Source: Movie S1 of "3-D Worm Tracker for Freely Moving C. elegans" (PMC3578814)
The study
The authors build a two-camera stereoscopic system to record C. elegans moving inside a three-dimensional medium and reconstruct its path and body posture.

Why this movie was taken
It is a raw stereoscopic recording from the posture (kinematic) analysis. A young adult wild-type N2 hermaphrodite is inside 2.5% gelatin in M9 buffer in a small cuvette. Imaging is transmitted light, with no fluorescent marker; the worm appears dark on a grey background. The two panels, side by side, are simultaneous views of the same worm from two cameras at right angles (X-Z and Y-Z projections); which panel is which is not labelled. An operator moves the motorized stage to keep the worm at the focal point, so background specks may shift because of the stage. Kinematic recordings were made at 13 frames/s with 16 ms exposure, fields about 5 mm wide; the playback rate and scale of this file are not stated, and there is no clock or scale bar.

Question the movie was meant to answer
How do the worm's body shape and movement appear from two perpendicular directions over time, and how well is it kept in focus?

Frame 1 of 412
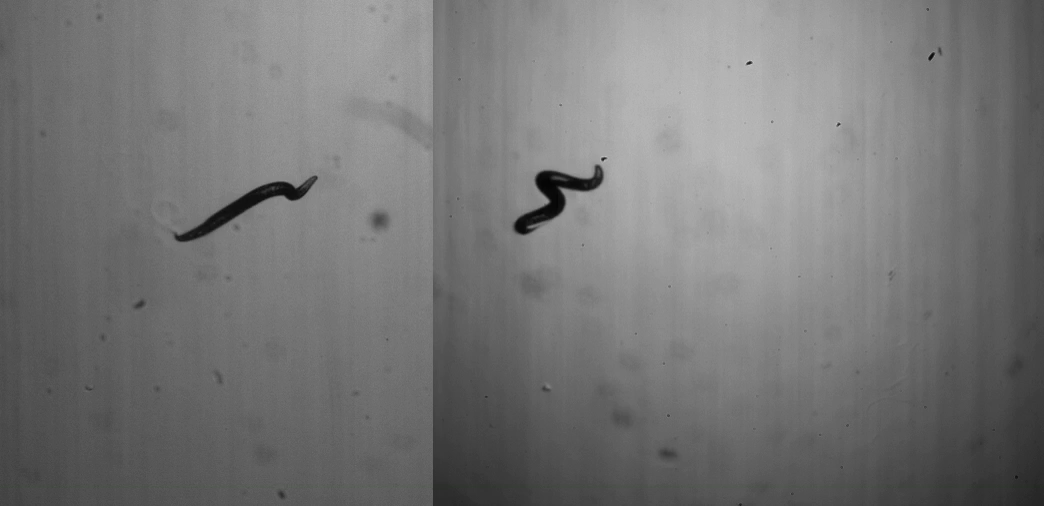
The worm is a muscle-driven, pressurised tube, caught here in a strongly bent posture within a gel that supports it on all sides. Under its elastic cuticle, 95 body-wall muscle cells run in four longitudinal strips, two dorsal and two ventral. From other work, cholinergic motor neurons contract one side while GABAergic neurons relax the other, and proprioceptive coupling passes each bend along the body. Waves travelling from head to tail push against the medium and drive the worm forward; reversed waves drive it backward. On agar this bending is largely dorsoventral and the worm lies on its side. Gelatin removes that constraint, so the two perpendicular views can test whether the body bends or twists out of one plane.

At this moment the body makes several tight, alternating bends in the right view, but in the left it is nearly straight apart from a sharp bend near the upper end. Most bends therefore swing the body along the left camera's line of sight, which hides them there. The trunk itself runs steeply away from the right camera, so foreshortening squeezes the wave and makes its bends look tighter than they are. The upper bend shows in both views, suggesting a posture that is not quite planar. That paler upper end is probably the head, where the clear pharynx precedes the dark, granule-filled intestine; the opposite end narrows like a tail. One frame cannot show the direction of travel.

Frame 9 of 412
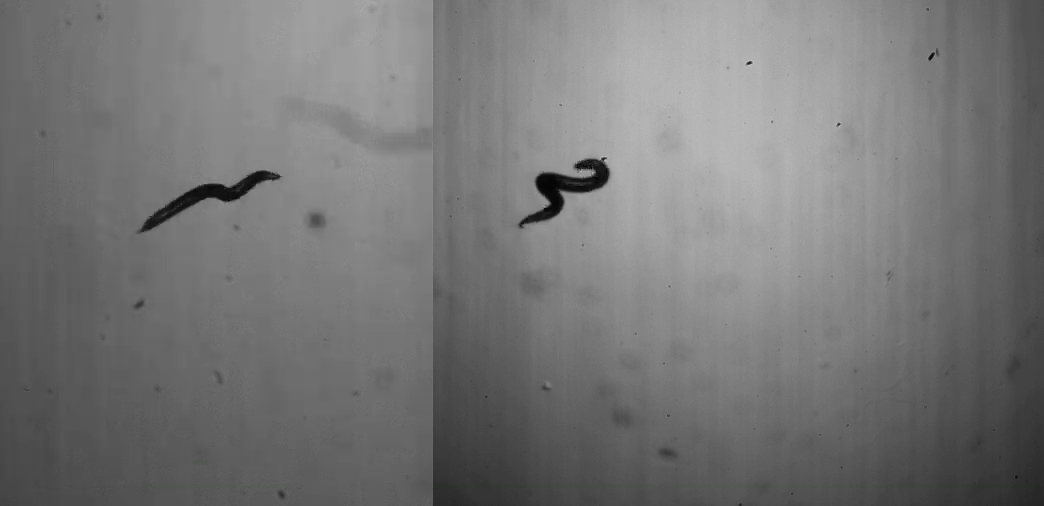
The worm is crawling forward, pale end first, which strengthens the reading that this end is the head. In the right view the head curls over into a new hook, while the two mid-body bends stay almost fixed in the gel and the tail straightens out of its folded-back position as it is drawn in behind. In the left view the anterior bend also holds its place beside a nearby speck as more of the body passes through it (the late jump of worm and specks together is the stage). Each bend therefore travels backward along the body while staying nearly still in the gelatin, so there is little slip and contraction becomes forward thrust.

Head motor neurons and neck muscles probably start each new bend, and proprioceptive coupling then passes it back. The new hook is strong in the right view but only a slight dip of the tip in the left, so this turn swings the head mainly along the left camera's line of sight, like the bends behind it.

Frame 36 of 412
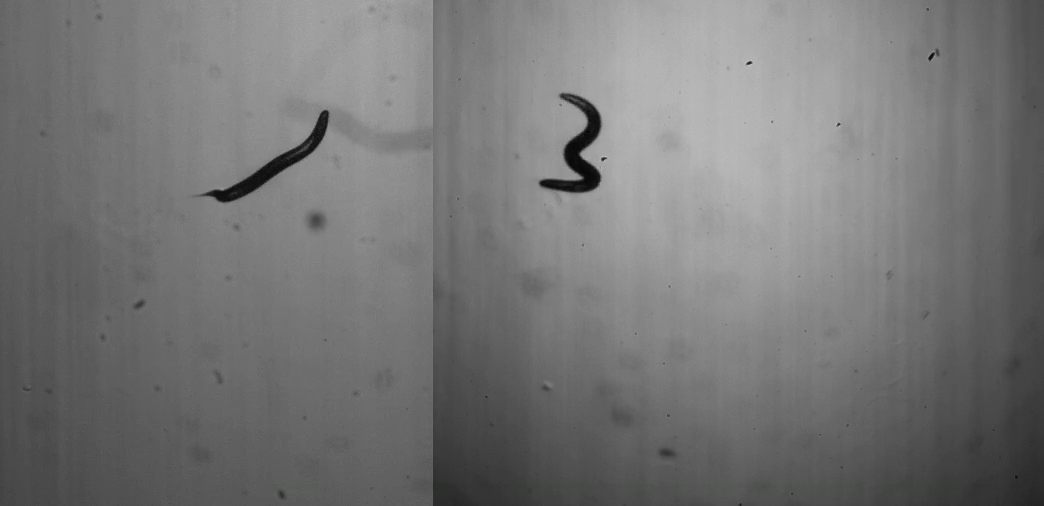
The worm keeps crawling forward, and its head completes roughly one full swing: in the right view it uncurls from the hook, bends to the opposite side, then curves back. Dorsal and ventral neck muscles probably contract in alternation, although this view cannot tell which side is dorsal. The hook's bend remains within about half a body width of its old place in the gel while the body threads through it, so it now lies near the tail. The tail tip has also reached about where a mid-body bend stood earlier. With the gel's specks steady in both views, this is strong evidence for low slip: the gel acts as a mould, and each segment follows the one ahead.

The head also tips upward, levels and turns up again in the left view, so its bending is not confined to the right view's plane. The front of the body now climbs more steeply, probably because a biased head swing is steering it and the rest is following. The slender, trailing tail supports the earlier head–tail reading.

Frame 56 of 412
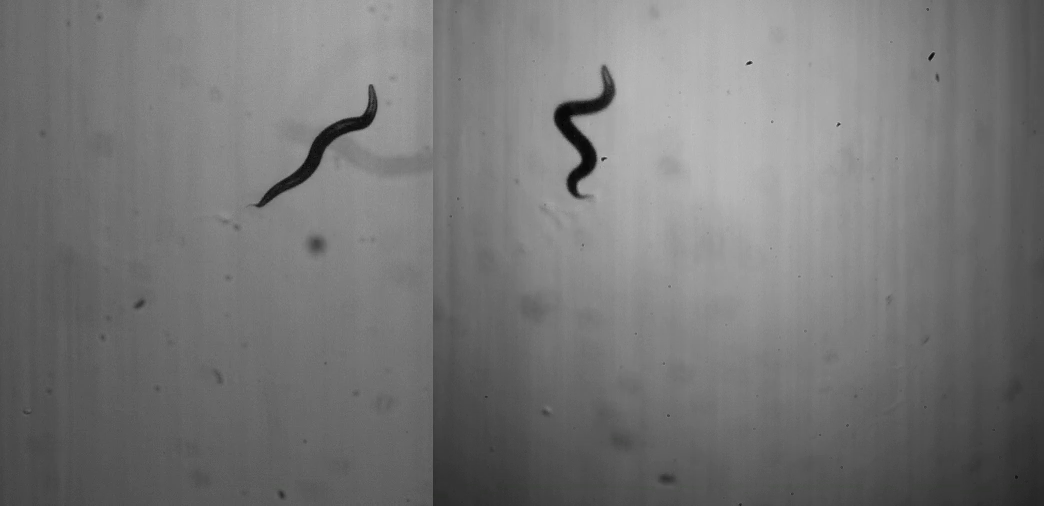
The worm keeps crawling forward, and its head explores more than one plane. First it reaches sideways in the left view while nearly end-on in the right. Then it sweeps across the right view while end-on in the left, and finally turns up in both. From anatomical work, nerve-ring motor neurons can drive the four head-muscle quadrants more independently than the ventral-cord neurons drive the trunk, although sublateral motor neurons reach the four body quadrants separately too [PMC5384828]. Such control probably lets the head point freely, although rolling of the body could contribute.

The left view now shows alternating bends along a body that was nearly straight behind the head, so the trunk is following a non-planar path set by the head. The tail is drawn in last, leaving faint marks that are probably disturbed gel.

Allowing for an early stage shift, the bends hold within about half a body width of their old places in the gel, which again supports low slip.

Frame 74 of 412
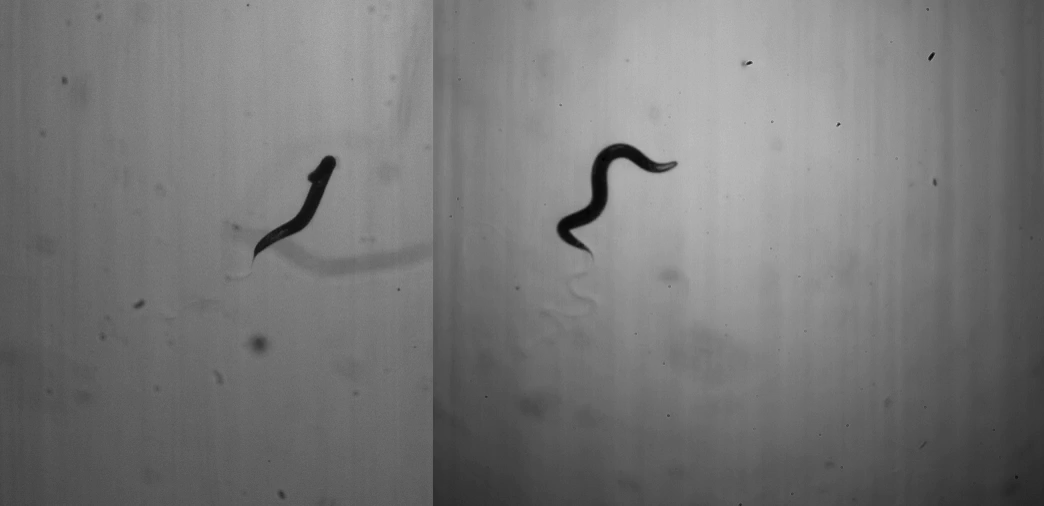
The worm keeps crawling forward but turns out of its climb, with the head setting a course nearly along the left camera's line of sight. In the right view the head bends sideways, arches over and dips, then flicks its tip up as the next, opposite bend begins. In the left view the same front end shrinks to a dark stub, with the head finally showing only as a small bump beside the arch. This shortening is projection, not muscle shortening the body.

The tail now leaves a clear wavy groove in the right view. Once stage motion is allowed for, it matches bends the body held earlier, and the tail tip sits where a mid-body bend stood. That supports the disturbed-gel reading and the low slip. Gelatin probably yields around the body yet resists sideways push, so the head's neck-muscle bends set a path that the trunk follows. The arch looks larger and more open than the bends behind it, but the older trunk still runs partly away from the right camera, which squeezes its zigzag. The turn of course may explain the difference without any change in bend size.

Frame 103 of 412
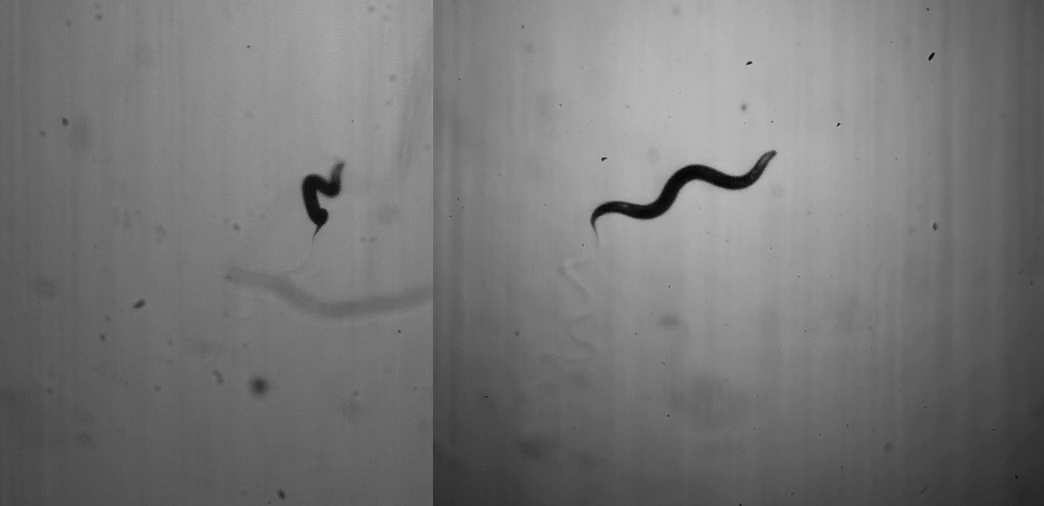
The worm keeps crawling forward and has straightened its course, because its neck muscles are now making more even, alternating bends. In the right view the head bends up, curves over, dips and rises again, about one full cycle. These bends spread back along a wave that looks more open than the zigzag behind it, largely because the body now lies across the right view instead of running away from its camera. The large arch that began this turn has become the tail bend. After allowing for the stage shift, it has flattened inward by roughly three-quarters of a body width as the body passed through it, so the trunk cuts the corner a little while still keeping to the path.

The groove shifts with the gel's specks and keeps its zigzag shape after the tail leaves, so gelatin probably holds the imprint of past posture.

The left view sees the worm strongly foreshortened. Its newer front section first leans the opposite way from the trunk, then folds over into a hook. The bending plane has probably turned, by head steering or body roll, though oblique viewing of a flatter wave could explain part of the hook.

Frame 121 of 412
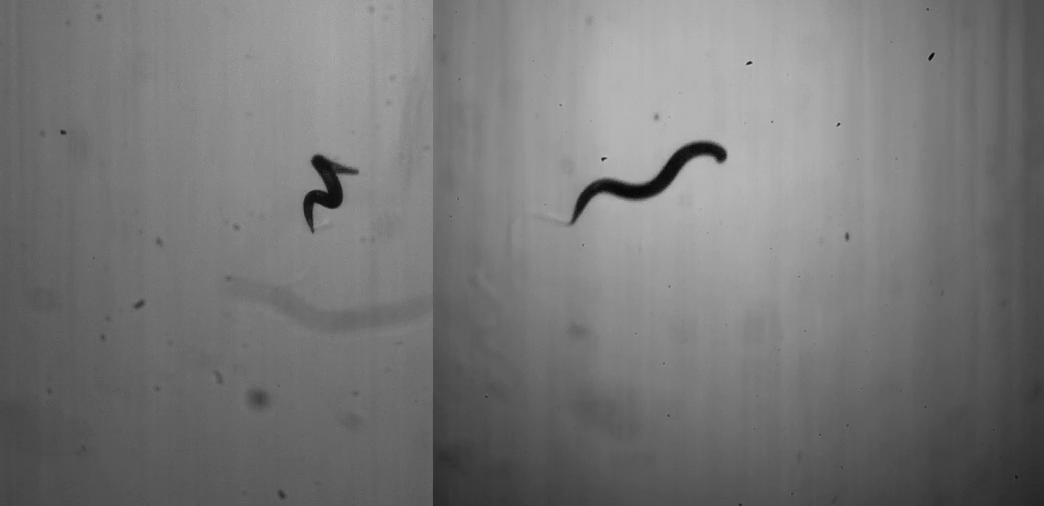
The worm keeps crawling forward while its head muscles throw the next bend largely out of the right view's plane. The head first reaches up, then turns along the right camera's line of sight: its tip shrinks to a small knob there while the left view shows it hooked to one side. It next sweeps through forward and dips, ending rounded and nearly end-on in the right view but extended to the opposite side in the left. Because both views agree, this favours a real turn of the bending plane over oblique viewing alone. Independent control of the head-muscle quadrants or a roll of the body could each produce it.

The trunk still follows the older path. After allowing for the stage, its mid-body crest and trough have scarcely moved, and the tail tip has reached the site of an earlier trough. Behind it, the groove keeps the sharp corner of the former tail bend, so low slip persists through the turn.

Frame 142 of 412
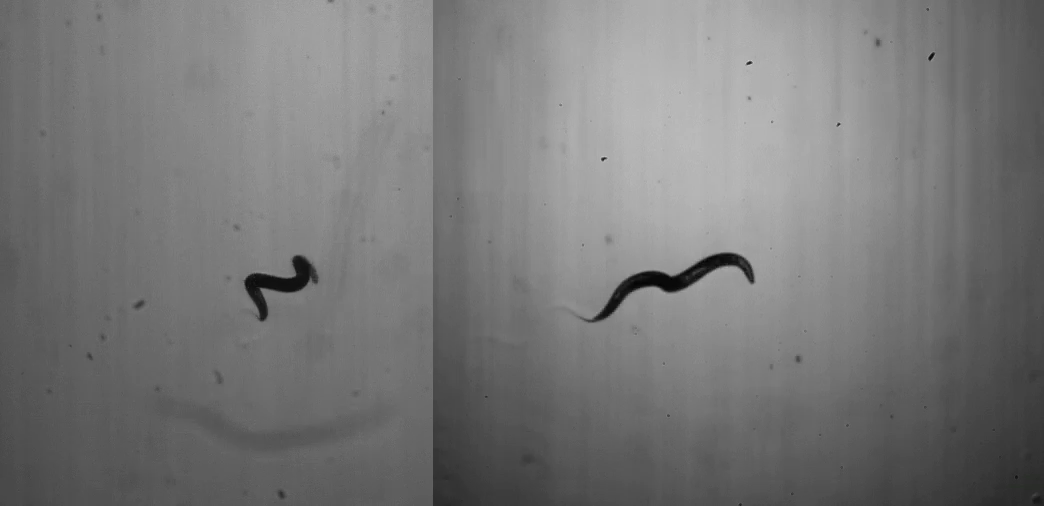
The worm keeps crawling forward while its head swings round through successive directions rather than rocking in one plane. The right view shows the head emerge from its end-on pose, point up, level off and curve down. In the left view, close to along the travel line, it reaches sideways, tips up, hooks back the other way, then folds over with its tip on the first side. Such a circling sweep probably needs the head-muscle quadrants to peak in sequence, though a body roll could also carry the bending plane around.

Allowing for the stage, the head's earlier fold is now a mid-body bend at almost the same gel site in both views, and the former mid-body trough holds the tail. So even an out-of-plane bend passes back with little slip.

The worm is sharper in the right view, so the clear front end, probably pharynx, contrasts with the dark intestine, supporting the head reading.

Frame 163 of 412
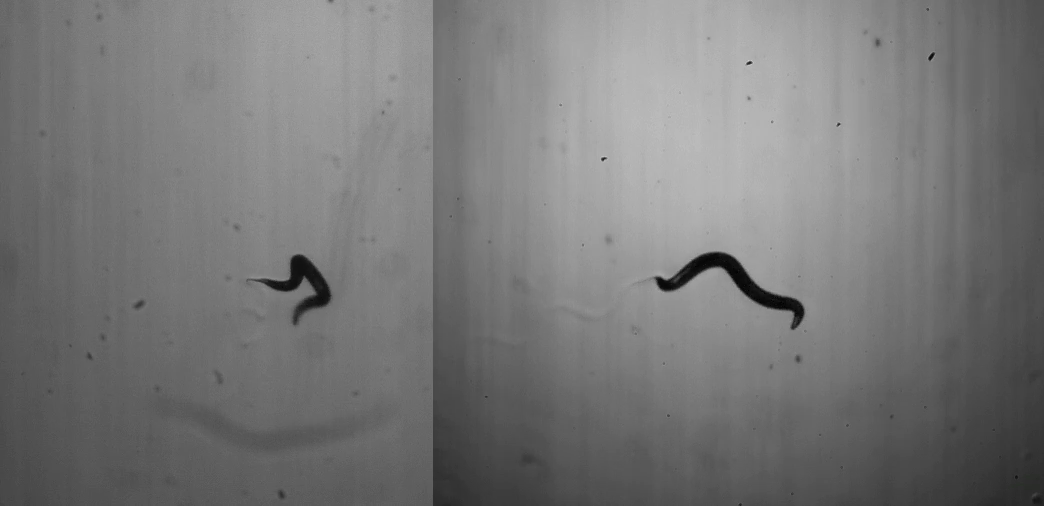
The worm keeps crawling forward and turns from climbing to descending, because its head adds two successive bends in different directions. In the right view the head swings down and forward, then levels into a shallow trough. The left view shows the same front section bending sharply back across the body, so most of that bend lies out of the right view's plane. The head then dips into a hook visible in the right view, while the left view shows its tip swinging from sideways to downward. This again suits sequential drive to the head-muscle quadrants, though body roll remains possible.

The stage is essentially still here, giving a cleaner test of slip. The crest behind the head stays in place in both views and becomes a mid-body bend, while the former mid-body trough now lies near the tail. The tail tip threads through it, leaving the groove behind. The trunk muscles are therefore repeating the head's earlier bends at fixed sites, turning a head movement into a whole-body change of course.

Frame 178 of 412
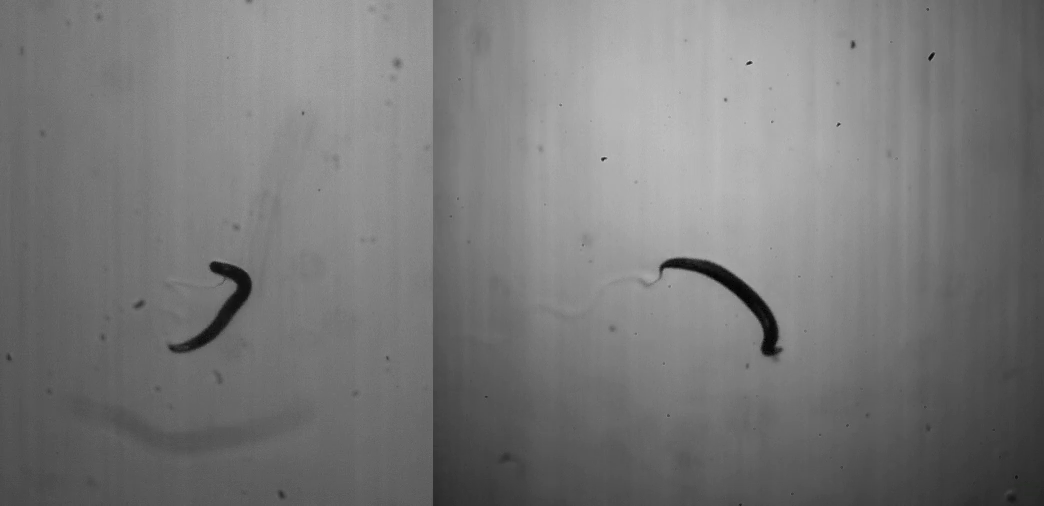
The worm keeps crawling forward, but its head levels out of the descent and steers nearly along the right camera's line of sight. In the right view the head first extends downward, then foreshortens to a blunt stub. The left view shows the same front section sweeping sideways and flattening. Agreement between the views again means a real out-of-plane turn, driven by the head-muscle quadrants or a body roll. The last small sideways flick in the right view is uncertain, because a gel speck lies beside the tip.

Allowing for an early stage shift, the former mid-body crest now holds the tail, and the groove keeps the old trough behind it. Slip is less perfect at mid-body: the shallow trough flattens into one long arc in the right view, and the fold in the left opens, each moving sideways by about half a body width. The trunk is probably cutting the corner, as relaxing muscle or tension along the body presses it sideways into yielding gelatin. So the trunk repeats head bends at fixed sites only approximately.

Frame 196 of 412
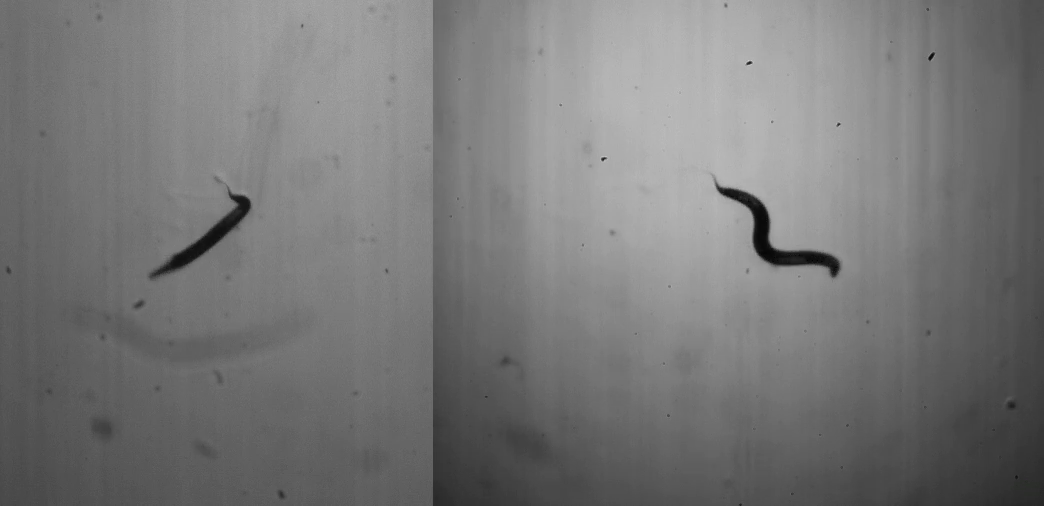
The worm keeps crawling forward, and its head turns from steep descent into a nearly level run before dipping again. In the right view the doubtful flick proves to be a real head movement: the head emerges from its end-on pose, extends sideways, then hooks down. In the left view the front stays blunt during the extension and then points obliquely down, so the dip shows in both views.

After allowing for two stage shifts, the new corner behind the head has stayed almost fixed beside a gel speck and become a mid-body trough. The left view shows this S-shaped trunk as almost a straight line, so these bends lie nearly in one plane seen edge-on. That fits the dorsoventral wiring of body muscle, with the tail's fold left over from an older plane.

The long arc tightens into a distinct crest, probably through renewed muscle contraction. The tail cuts about a body width inside the old path, so slip remains slight but not zero.

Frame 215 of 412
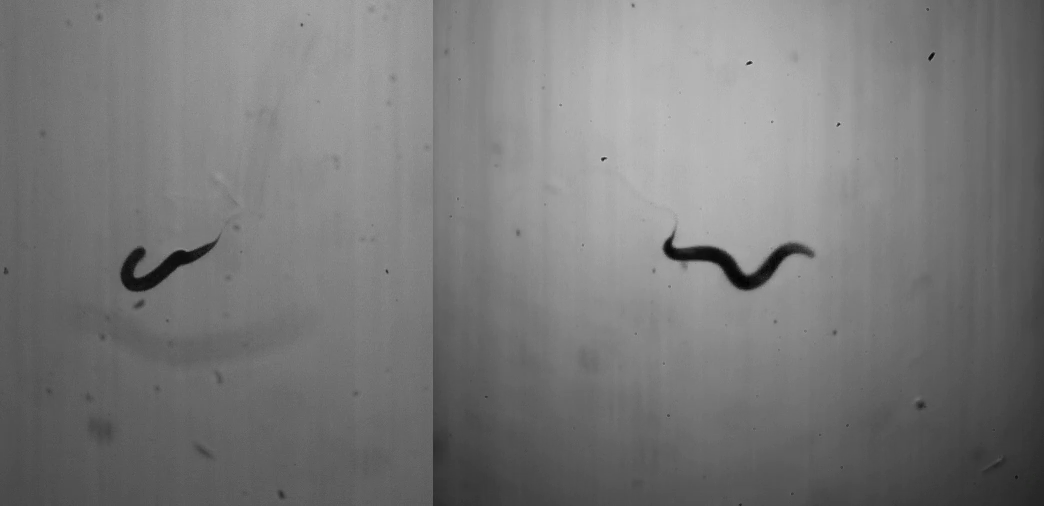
The worm keeps crawling forward and turns from descent into a climb, then its head curls over with a twist in the bending plane. In the right view the head finishes its dip, sweeps up and arches over, so trough and crest alternate. In the left view the same bends keep curling one way into a deep hook, reversing the head's sideways heading. A purely planar, alternating wave would not do this. The second bend is probably rotated, rather than simply opposed, relative to the first, through sequential drive to the head-muscle quadrants or a body roll.

Allowing for stage motion in the right view, the former mid-body trough has become the tail bend within about half a body width of its old gel site, and the new trough stays put as the body passes through. The crest left by the head's earlier hook rounds off into a shallow shoulder and slips inward by about half a body width. The path is therefore well kept, with the sharpest corners easing slightly, probably because relaxing muscle and yielding gel let them open.

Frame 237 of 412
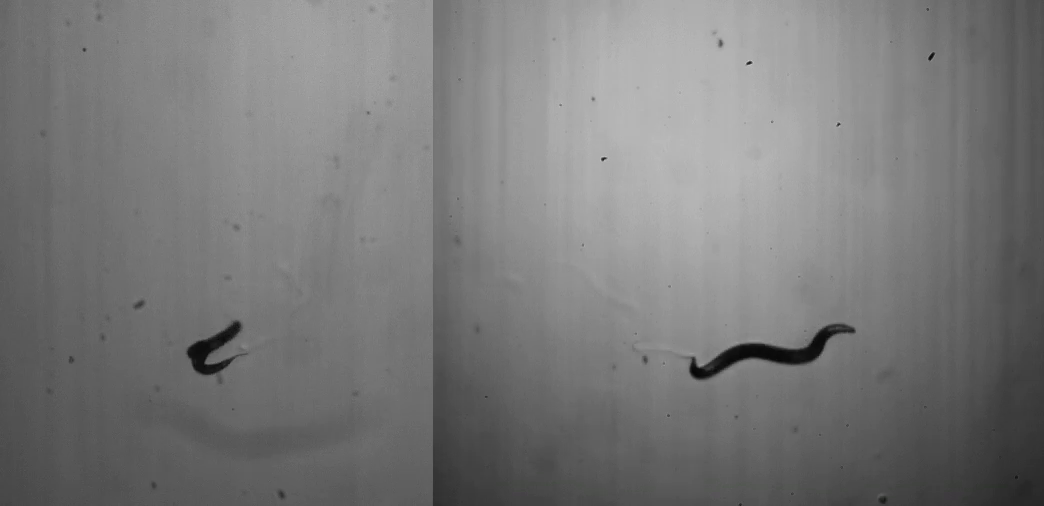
The worm keeps crawling forward and turns from a shallow dip into a renewed climb, because its head adds another bend outside the trunk's plane. In the right view the head dips and levels, turns sharply upward as a short stub, then extends and levels again. The left view shows the front almost end-on as a knob before it reaches upward toward the side where the tail trails, leaving a V-shaped body. The bend appears in both views, so it is a real oblique turn, again probably from uneven drive to the head-muscle quadrants or a body roll.

Allowing for the stage, the right-view mid-body trough becomes the tail bend within about half a body width of its gel site. The crest ahead of it also stays put but flattens a little, and the left view's hook keeps its place relative to the old groove. Grip is therefore good for these bends, and the tail's latest groove preserves the nearly straight stretch it just left.

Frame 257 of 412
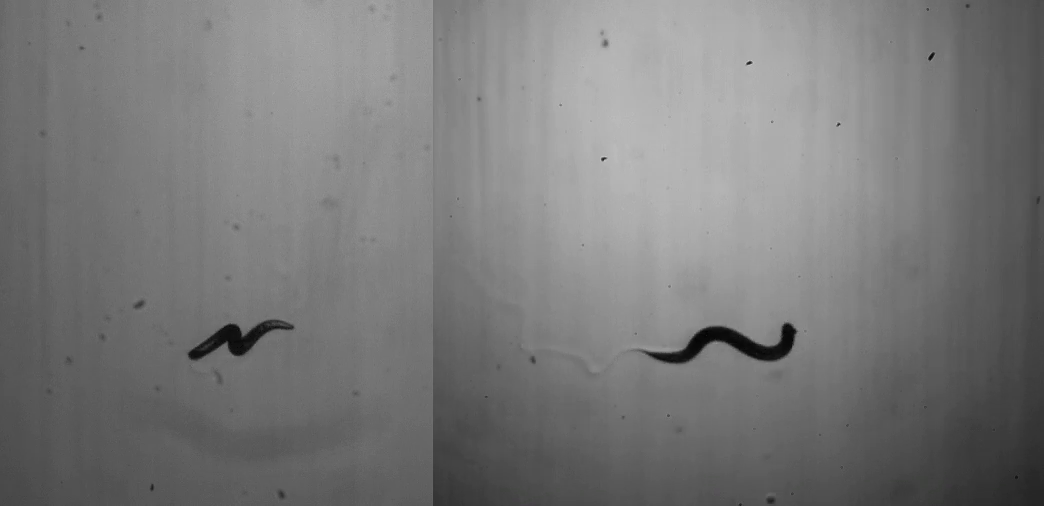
The worm keeps crawling forward, and its head makes nearly one full swing before turning along the right camera's line of sight. In the right view the head arches over, dips, levels and curls up into a blunt stub. The left view shows it hook downward, then reach far to the side where the tail used to trail. This is another real out-of-plane bend, probably from uneven drive to the head-muscle quadrants or a body roll.

Grip is good along the trunk. Allowing for the late stage shift, the new crest barely moves as it passes from head to mid-body, and the trough behind it becomes the tail bend. The trunk straightens a little only at the shallow crest just ahead of the tail, and the tail's groove keeps the next trough as a notch. The newer crest is taller in the right view, either because the neck muscles made a larger bend or because the bending plane has turned further into that view. The stage move also brings the worm into sharper focus in the left view, where the pale front end again fits the pharynx.

